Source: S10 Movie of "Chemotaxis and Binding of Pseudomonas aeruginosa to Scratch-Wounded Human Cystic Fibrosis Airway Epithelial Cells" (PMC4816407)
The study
The authors grow human cystic fibrosis airway epithelial cells (CFBE41o-) as confluent layers on coverglasses, add the bacterium Pseudomonas aeruginosa, scratch the layer with a needle during recording, and film how bacteria of different genotypes behave before and after the scratch.

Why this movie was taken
It is one of a set comparing bacterial strains and bathing solutions. The bacteria here are PAO1-ΔpctABC, which lack the genes for three amino acid-sensing receptors (pctA, pctB and pctC), added at 2 bacteria per cell in Ringer solution. They are stained with Syto 11 (green dye) and appear as small bright dots or rods. The epithelial cells are loaded with BCECF (also green dye) to make them visible, and are the large, softer shapes. The frames are a single grey-scale panel. Confocal imaging with a 20x objective focused about 2–5 µm above the cell layer; images are stated to be taken every 20 s, 59 frames in the file. No clock or scale bar is printed, and the exact time of the scratch is not given for this movie.

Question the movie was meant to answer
How, if at all, do the number, position and movement of these mutant bacteria change after the cell layer is scratched?

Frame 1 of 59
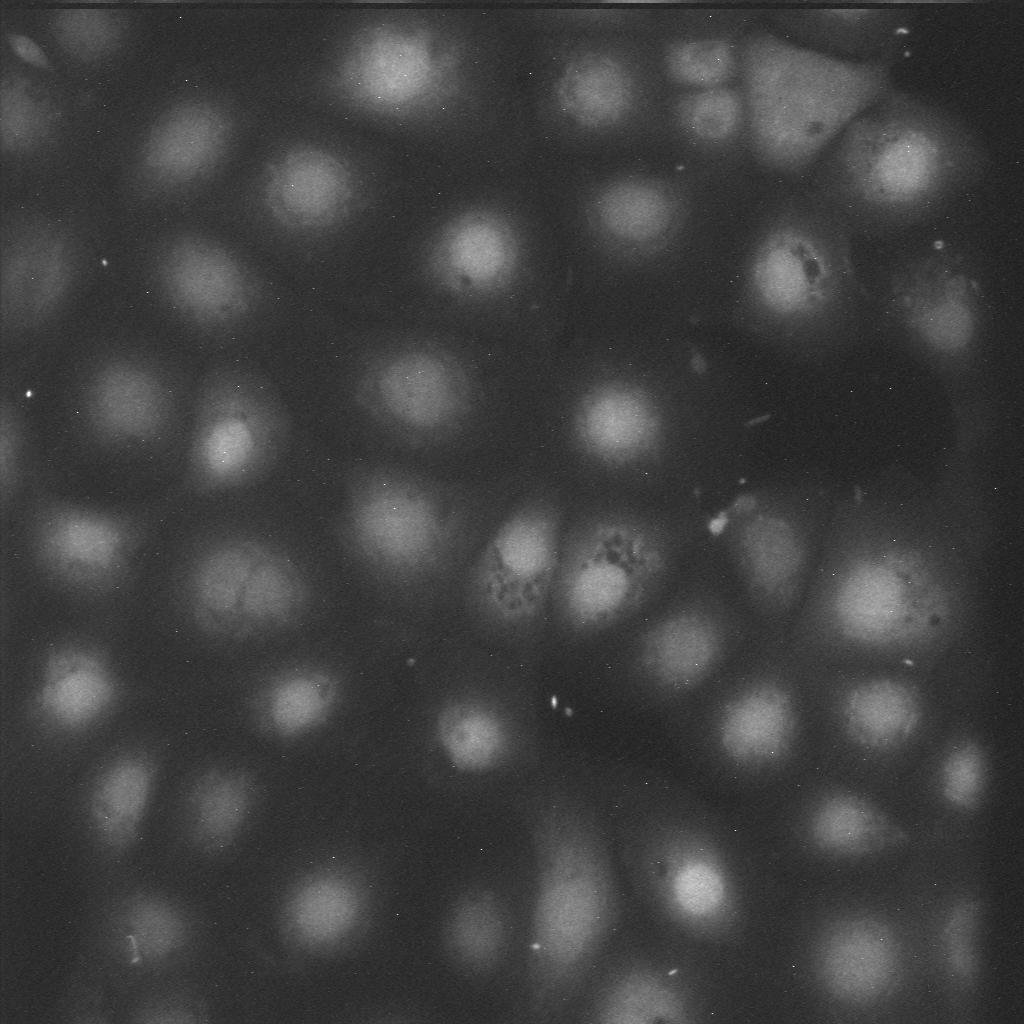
The epithelial layer looks unwounded, and only a few bacteria sit over it, a baseline for asking whether damage draws them in. The cystic fibrosis airway cells take up BCECF as an ester, which their own esterases cleave and trap, so the signal in most cells implies intact membranes. With focus just above the layer, the thicker central part of each cell, probably over the nucleus, glows most while the thin margins fade. Several cells contain round dye-excluding compartments, probably vacuoles. The dark area among the cells toward the right could be a poorly loaded or very flat cell, or a gap; it shows no sign of being a fresh scratch.

P. aeruginosa swims with a polar flagellum, and its chemoreceptors bias swimming up attractant gradients through the CheA–CheY pathway. Torn cells should spill amino acids and other metabolites. Without PctA, PctB and PctC, these mutants should sense amino acids poorly, though other receptors remain, so the scratch tests how much wound-finding depends on those three.

For now, roughly a dozen Syto 11-like dots and rods lie scattered, with no broad gathering at any cell; some of the larger bright bodies may be debris. One frame cannot show which bacteria are swimming and which are attached.

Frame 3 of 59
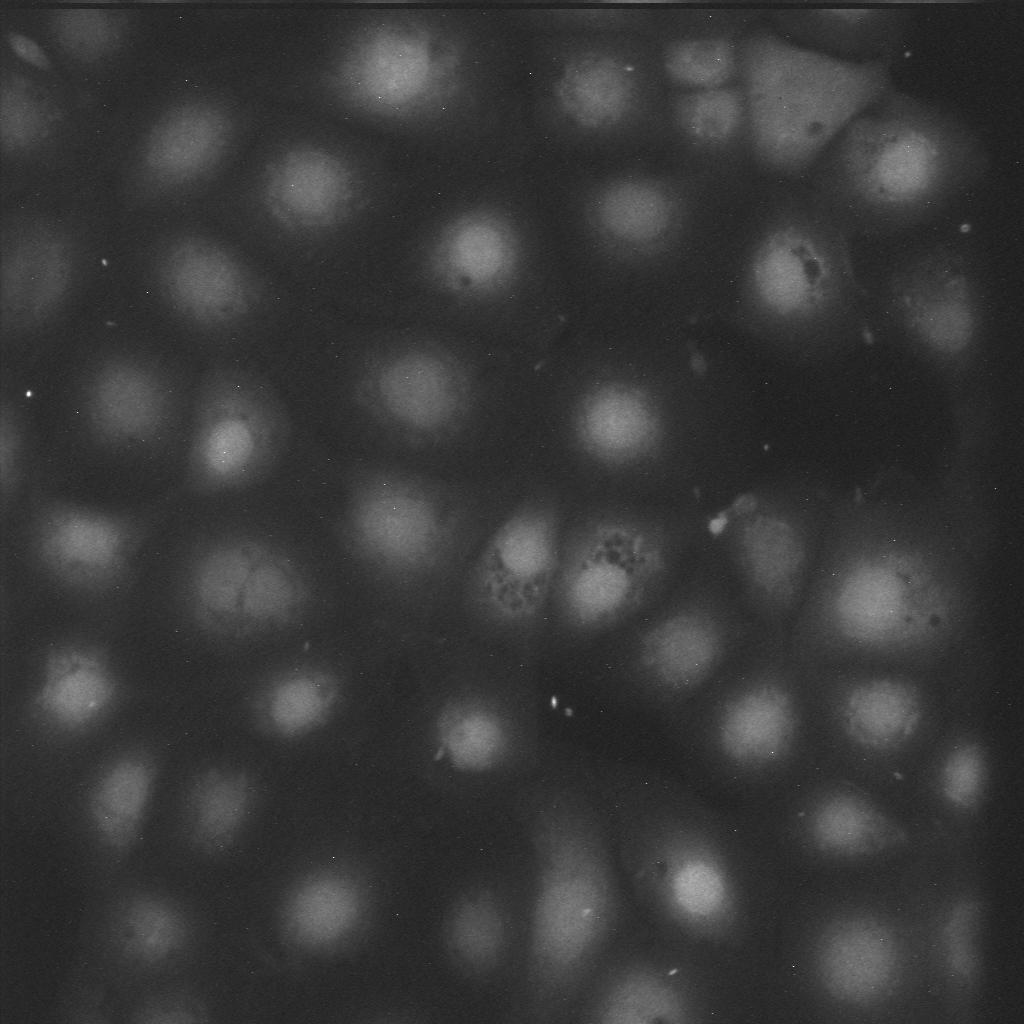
The bacteria now separate into a held group and a passing one, which one frame could not show. Several bright dots, including the close pair beside the dark gap below the vacuolated cells, hold their places for 40 s. These are probably bacteria attached to the epithelium, by flagellum or type IV pili, though dead bacteria or debris would look the same. A few others can be followed: one by the upper-right cells and one among the central-left cells each creep rightward, one or two body lengths per 20 s. That is far slower than the tens of micrometres per second typical of *P. aeruginosa* swimming, and the shared direction suggests gentle flow. Other rods vanish from one frame to the next while new ones appear over different cells, as expected of swimmers crossing the thin focal plane. The slender rod at the large dark area was probably stretched by moving during the scan.

The mutants therefore turn over without gathering. The epithelial cells keep their shapes and BCECF, and nothing suggests a scratch yet.

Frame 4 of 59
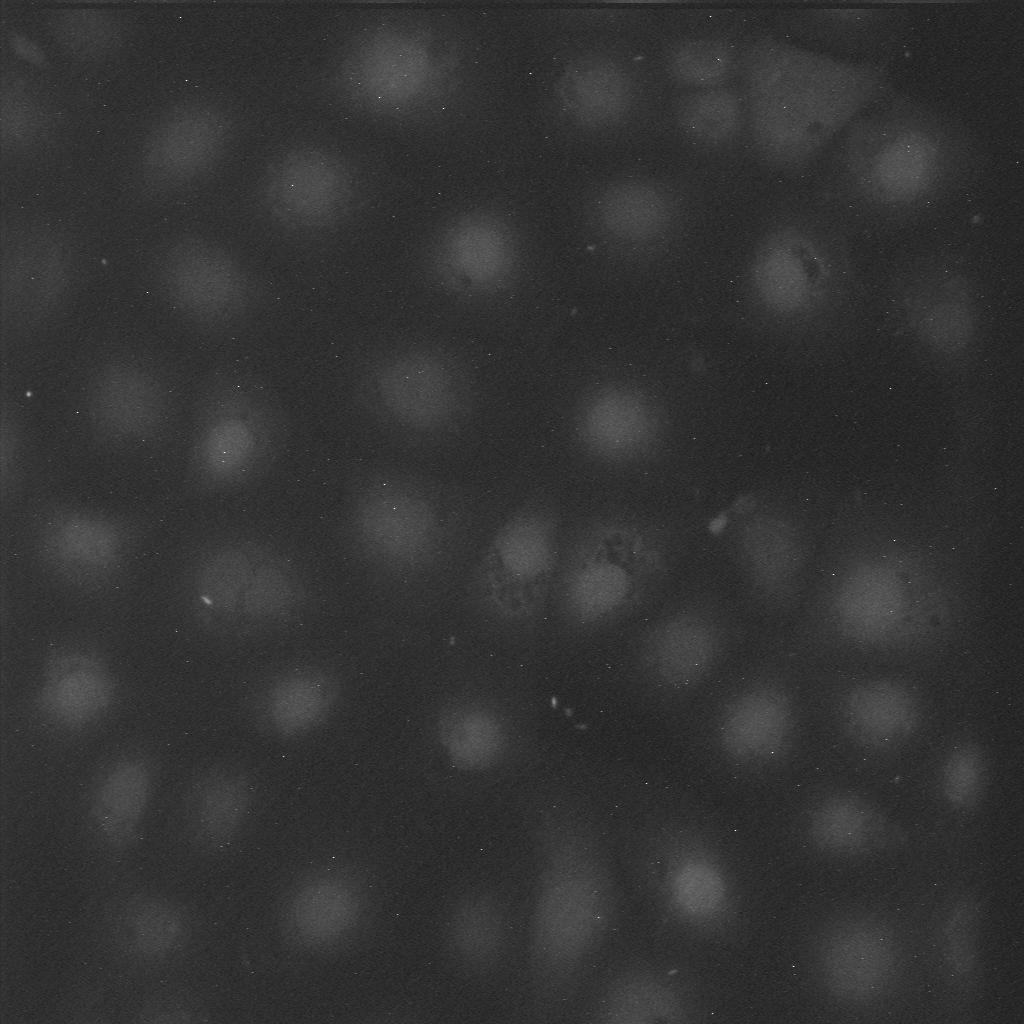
The mutants keep passing without a net gathering, and the epithelium still looks unwounded. The pair beside the vacuolated cells stays put and is joined by a third dot a few micrometres away. This could be a swimmer that has just landed or one caught passing, and a single arrival is too little to suggest recruitment. Elsewhere, a bright rod appears over the paired cell bodies at left, as expected of swimmers entering the focal plane. The dots that can be matched, including the one over the elongated lower cell and one near the upper-right cells, again shift rightward by about a body length, which suits slow drift with the fluid.

All the epithelial cells dim together but keep their positions and outlines. BCECF would dim if the cells acidified or leaked, but the stationary Syto 11-like dots fade too, so lower excitation or detection, or a small focus shift, is likelier. The added pinpoint speckle is probably detector noise, not new bacteria.

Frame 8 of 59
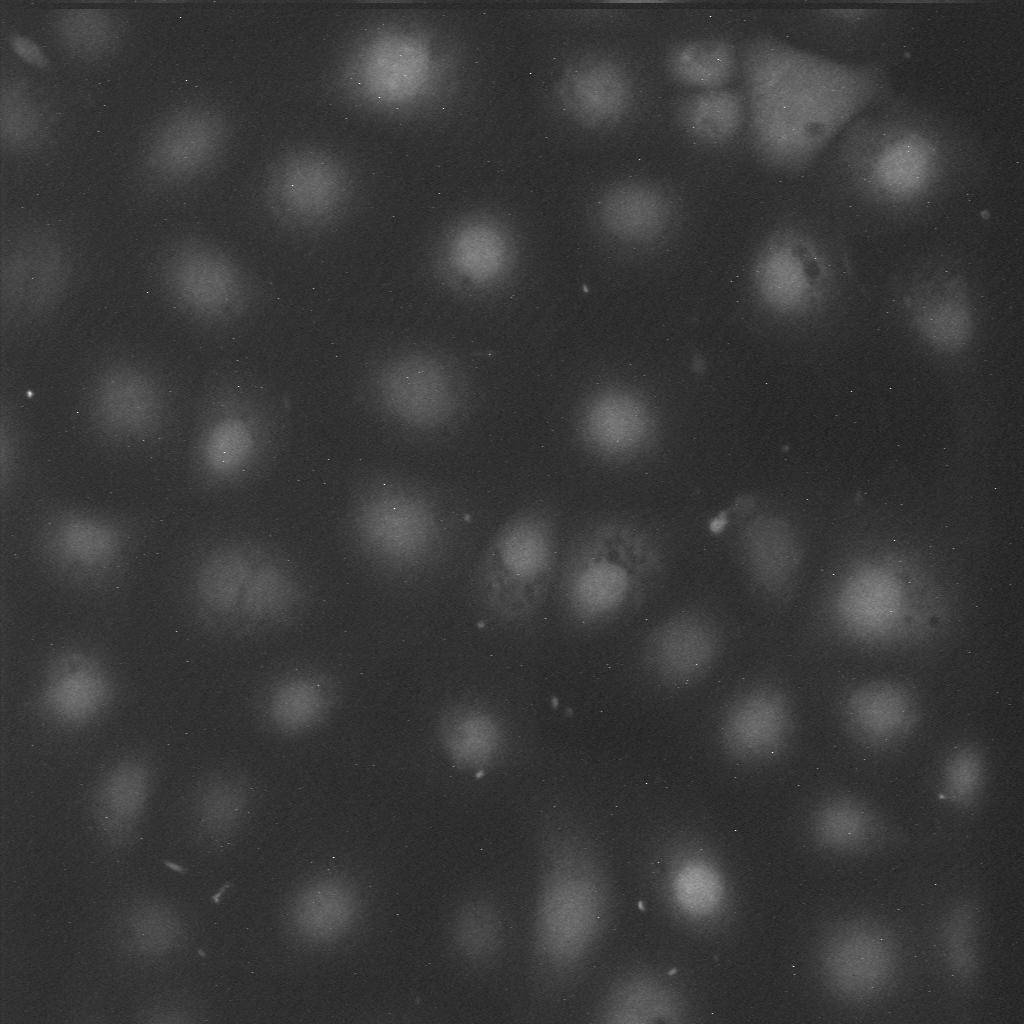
Many of the mutants drift slowly along with the fluid or lie loosely held. Several dots stay recognisable across this interval and creep roughly the same way, toward the right: one from the elongated lower cell toward its bright neighbour, one toward the small cell at right, one toward the cell above the centre. Such slow, shared motion, about a body length or more per 20 s, suggests gentle flow acting on weakly motile bacteria, while the close pair below the vacuolated cells stays anchored.

A rod near the lower-left cells turns as it drifts, which fluid or weak flagellar activity could cause. The third dot beside the pair is gone, so it never settled. Other bacteria still come and go, probably some by swimming.

No gathering or scratch is visible. BCECF signal recovers across the epithelium in place, which argues against the earlier dimming having been dye leakage.

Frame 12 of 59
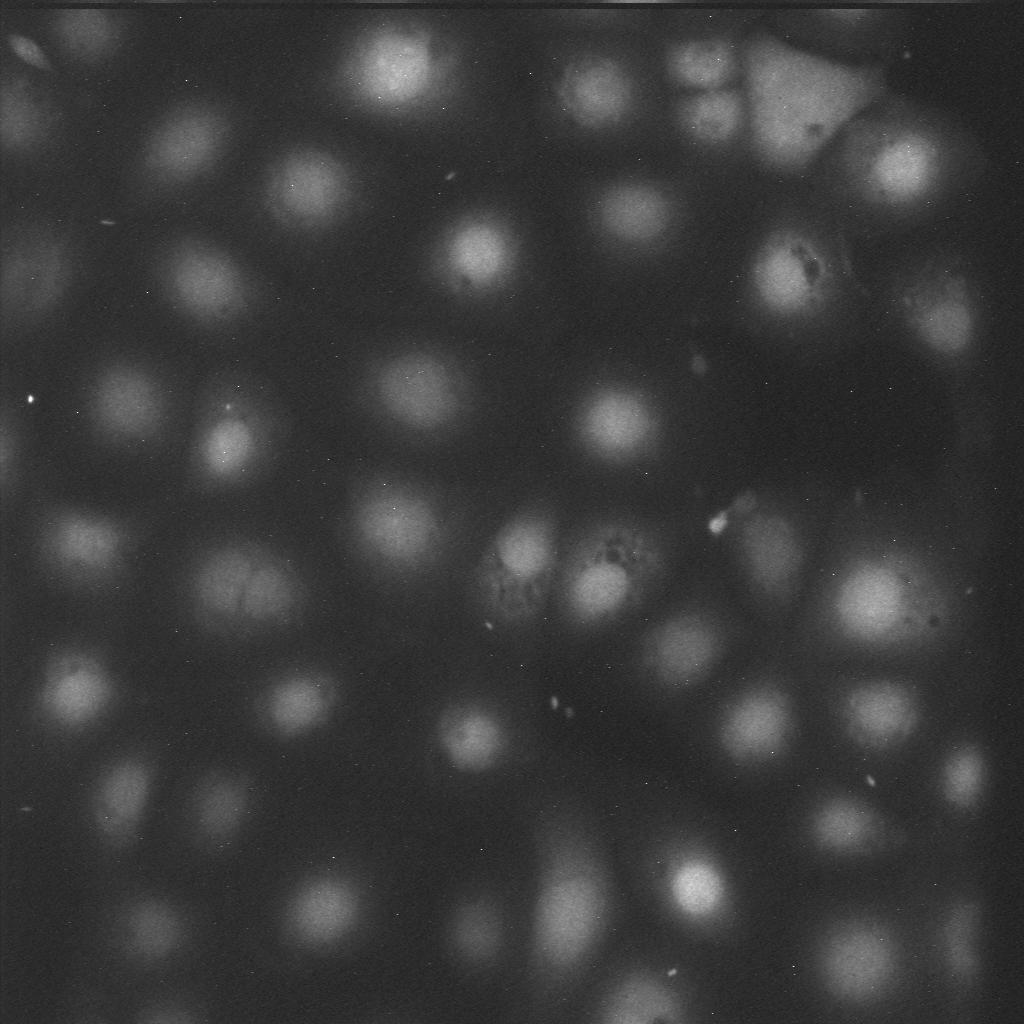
The mutants keep passing over an intact epithelium without accumulating, and slow rightward drift still carries those that can be followed. A rod in the gap left of the vacuolated cells advances about three body lengths in 40 s, and the rod above the centre moves a similar distance in 20 s before it can no longer be identified. The forked rod at lower left also disappears. A similar forked shape seen 20 s later lies much too far away for this drift, so it was either another bacterium or one that swam. A newcomer between the small cells at right shifts about two body lengths over three frames, while a dot beside the bright compact cell at left lingers. Such differences probably reflect height above the layer, brief adhesion and each bacterium's own swimming.

The pair below the vacuolated cells remains anchored, so stable attachment is rare. Bacterial numbers stay similar, around a dozen.

The epithelial cells keep their outlines and vacuoles, and their BCECF signal rises and falls together between frames, so it does not report a lasting physiological change. No scratch is visible, so this still extends the baseline.

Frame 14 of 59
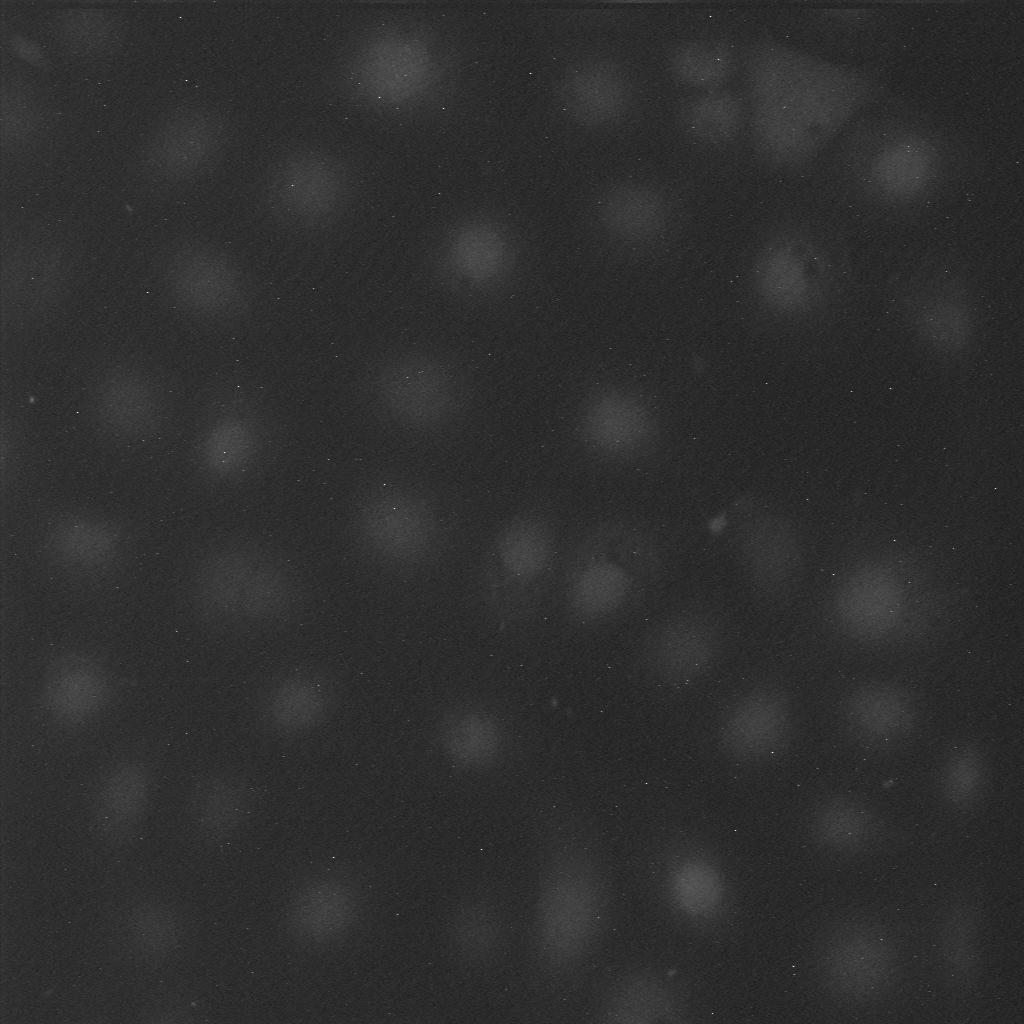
The mutants still drift slowly over an unwounded epithelium, without gathering. The rod between the small cells at right creeps farther right over 40 s, as does one over the upper-left cells, and each changes its angle as it goes. Turning during such slow, shared displacement suits cells carried by gentle flow, rotated by shear, Brownian motion or weak flagellar activity, better than sustained swimming. A rod below the left vacuolated cell barely moves and then shifts right, as if briefly held. Others stay put: the close pair, and a rod at the lowest cell near the bright compact one, which probably adheres there.

The epithelial cells dim sharply in the last 20 s, but so do the Syto 11-stained bacteria and the stationary bright body beside the large dark area. Two dyes fading together, with cell positions unchanged, points to reduced excitation or detection rather than BCECF leakage or acidification. The fainter bacteria may now be undetectable, so fewer visible dots does not mean they have left.

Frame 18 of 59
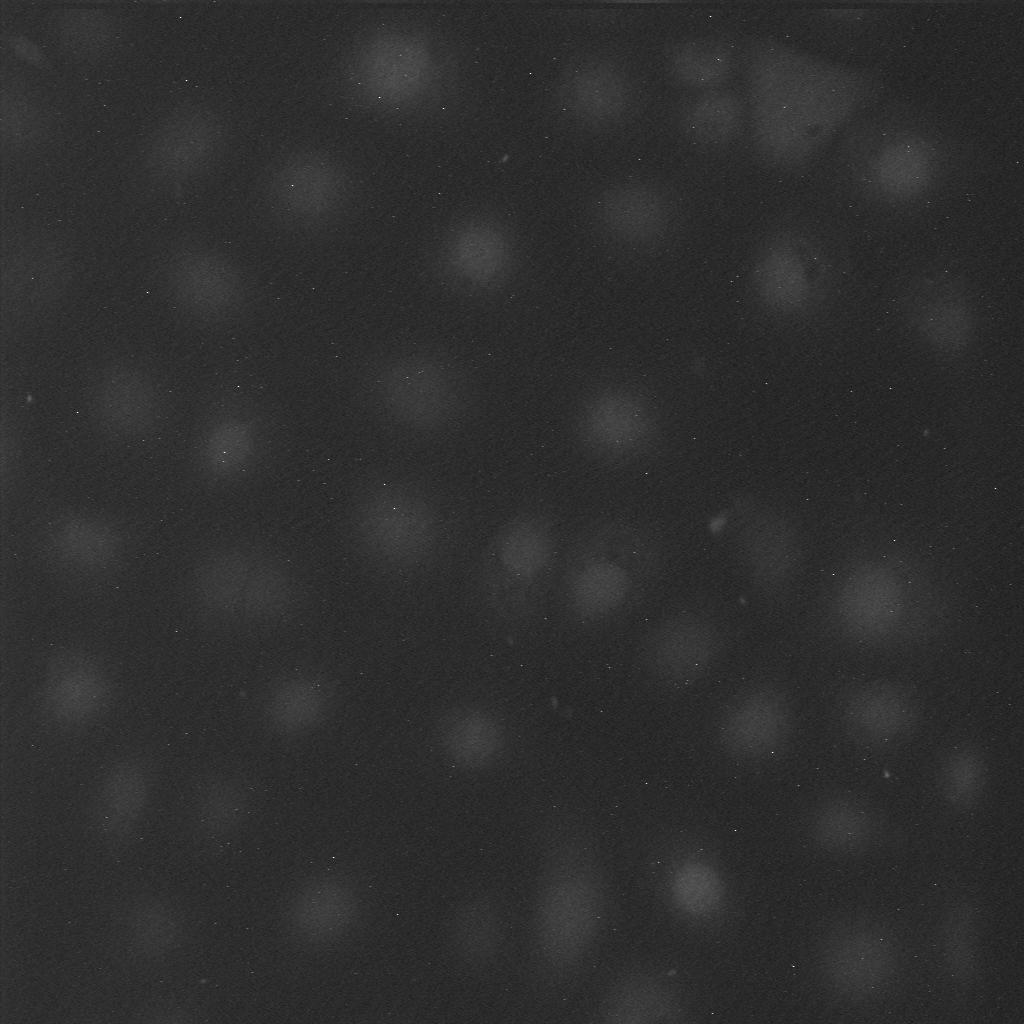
The mutants still show two behaviours over an unwounded epithelium, some passing and some lingering in place, and none are gathering. The shared rightward drift of the earlier baseline is now hard to find: the few bacteria that can be matched shift in mixed directions, so the gentle flow has probably slackened. At lower left, single bright dots appear in successive frames too far apart to be one slow drifter, so they are separate visitors or faster swimmers. A rod in the space above the central bright cell stays nearby for 60 s, shifting both ways and changing its angle. It may be pivoting on a loose surface tether or swimming weakly near the layer. Another hovers between the small cells at right, while the close pair and the dot by the lowest cell remain held.

Two bacteria appear together near the vacuolated upper-right cell, but neither is there 20 s later: a brief visit, not recruitment. The epithelial cells' BCECF signal partly recovers then dips slightly, again arguing against dye loss.

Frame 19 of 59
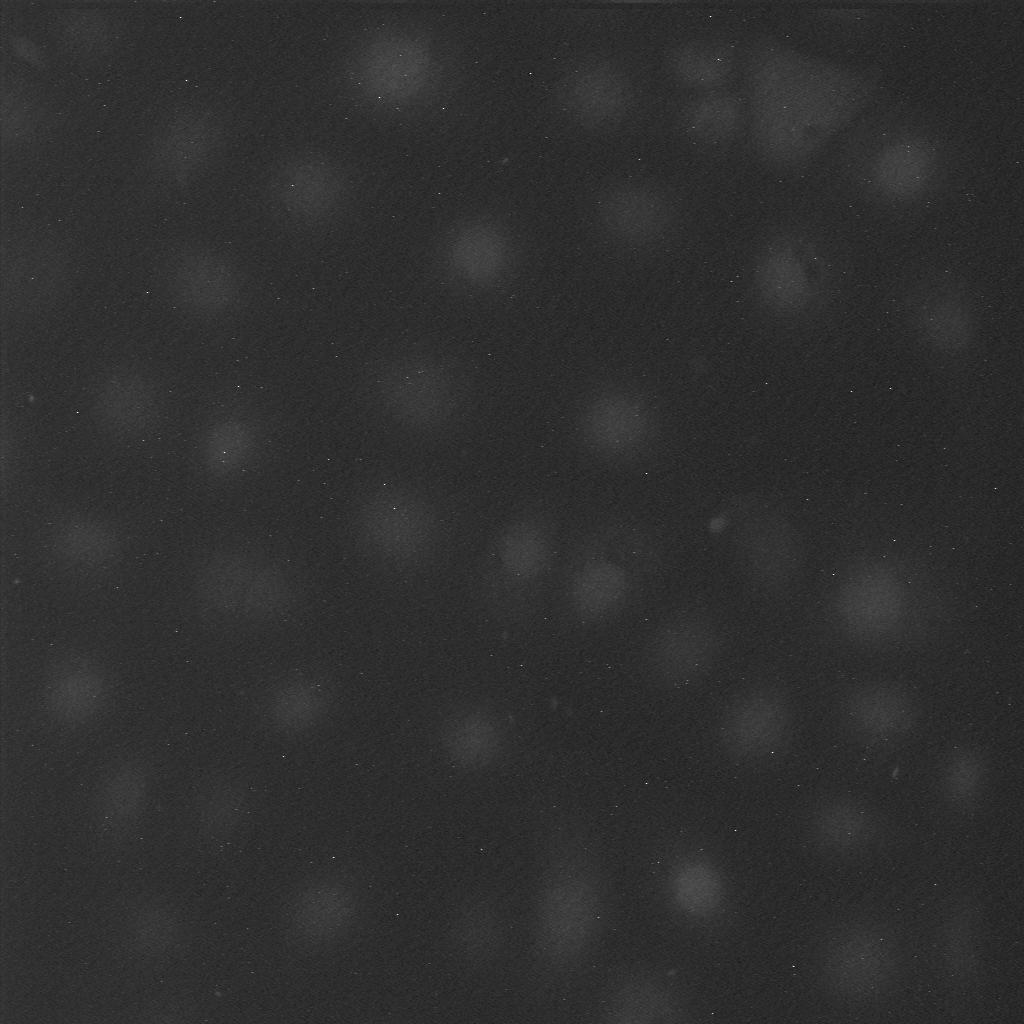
The mutants remain split between held and slowly carried bacteria, and nothing has gathered over the still unwounded epithelium. The rod above the central bright cell has hardly moved in 20 s, which favours the loose surface tether I suggested over free drift. The one hovering between the small cells at right shifts about one body length rightward and now lies at a clear tilt, as if released or rotated near the surface by weak flow. A dot at lower left, if it is the same bacterium, also creeps rightward.

The close pair stays anchored, with a faint dot beside it that is probably another passer-by. Two bacteria seen over the right-hand cells are no longer detectable. They may have left the focal plane, but the whole field dims again, including the epithelial BCECF and the stationary bright body, so they may simply be too faint. This loss is not evidence of bacteria leaving or cells leaking.

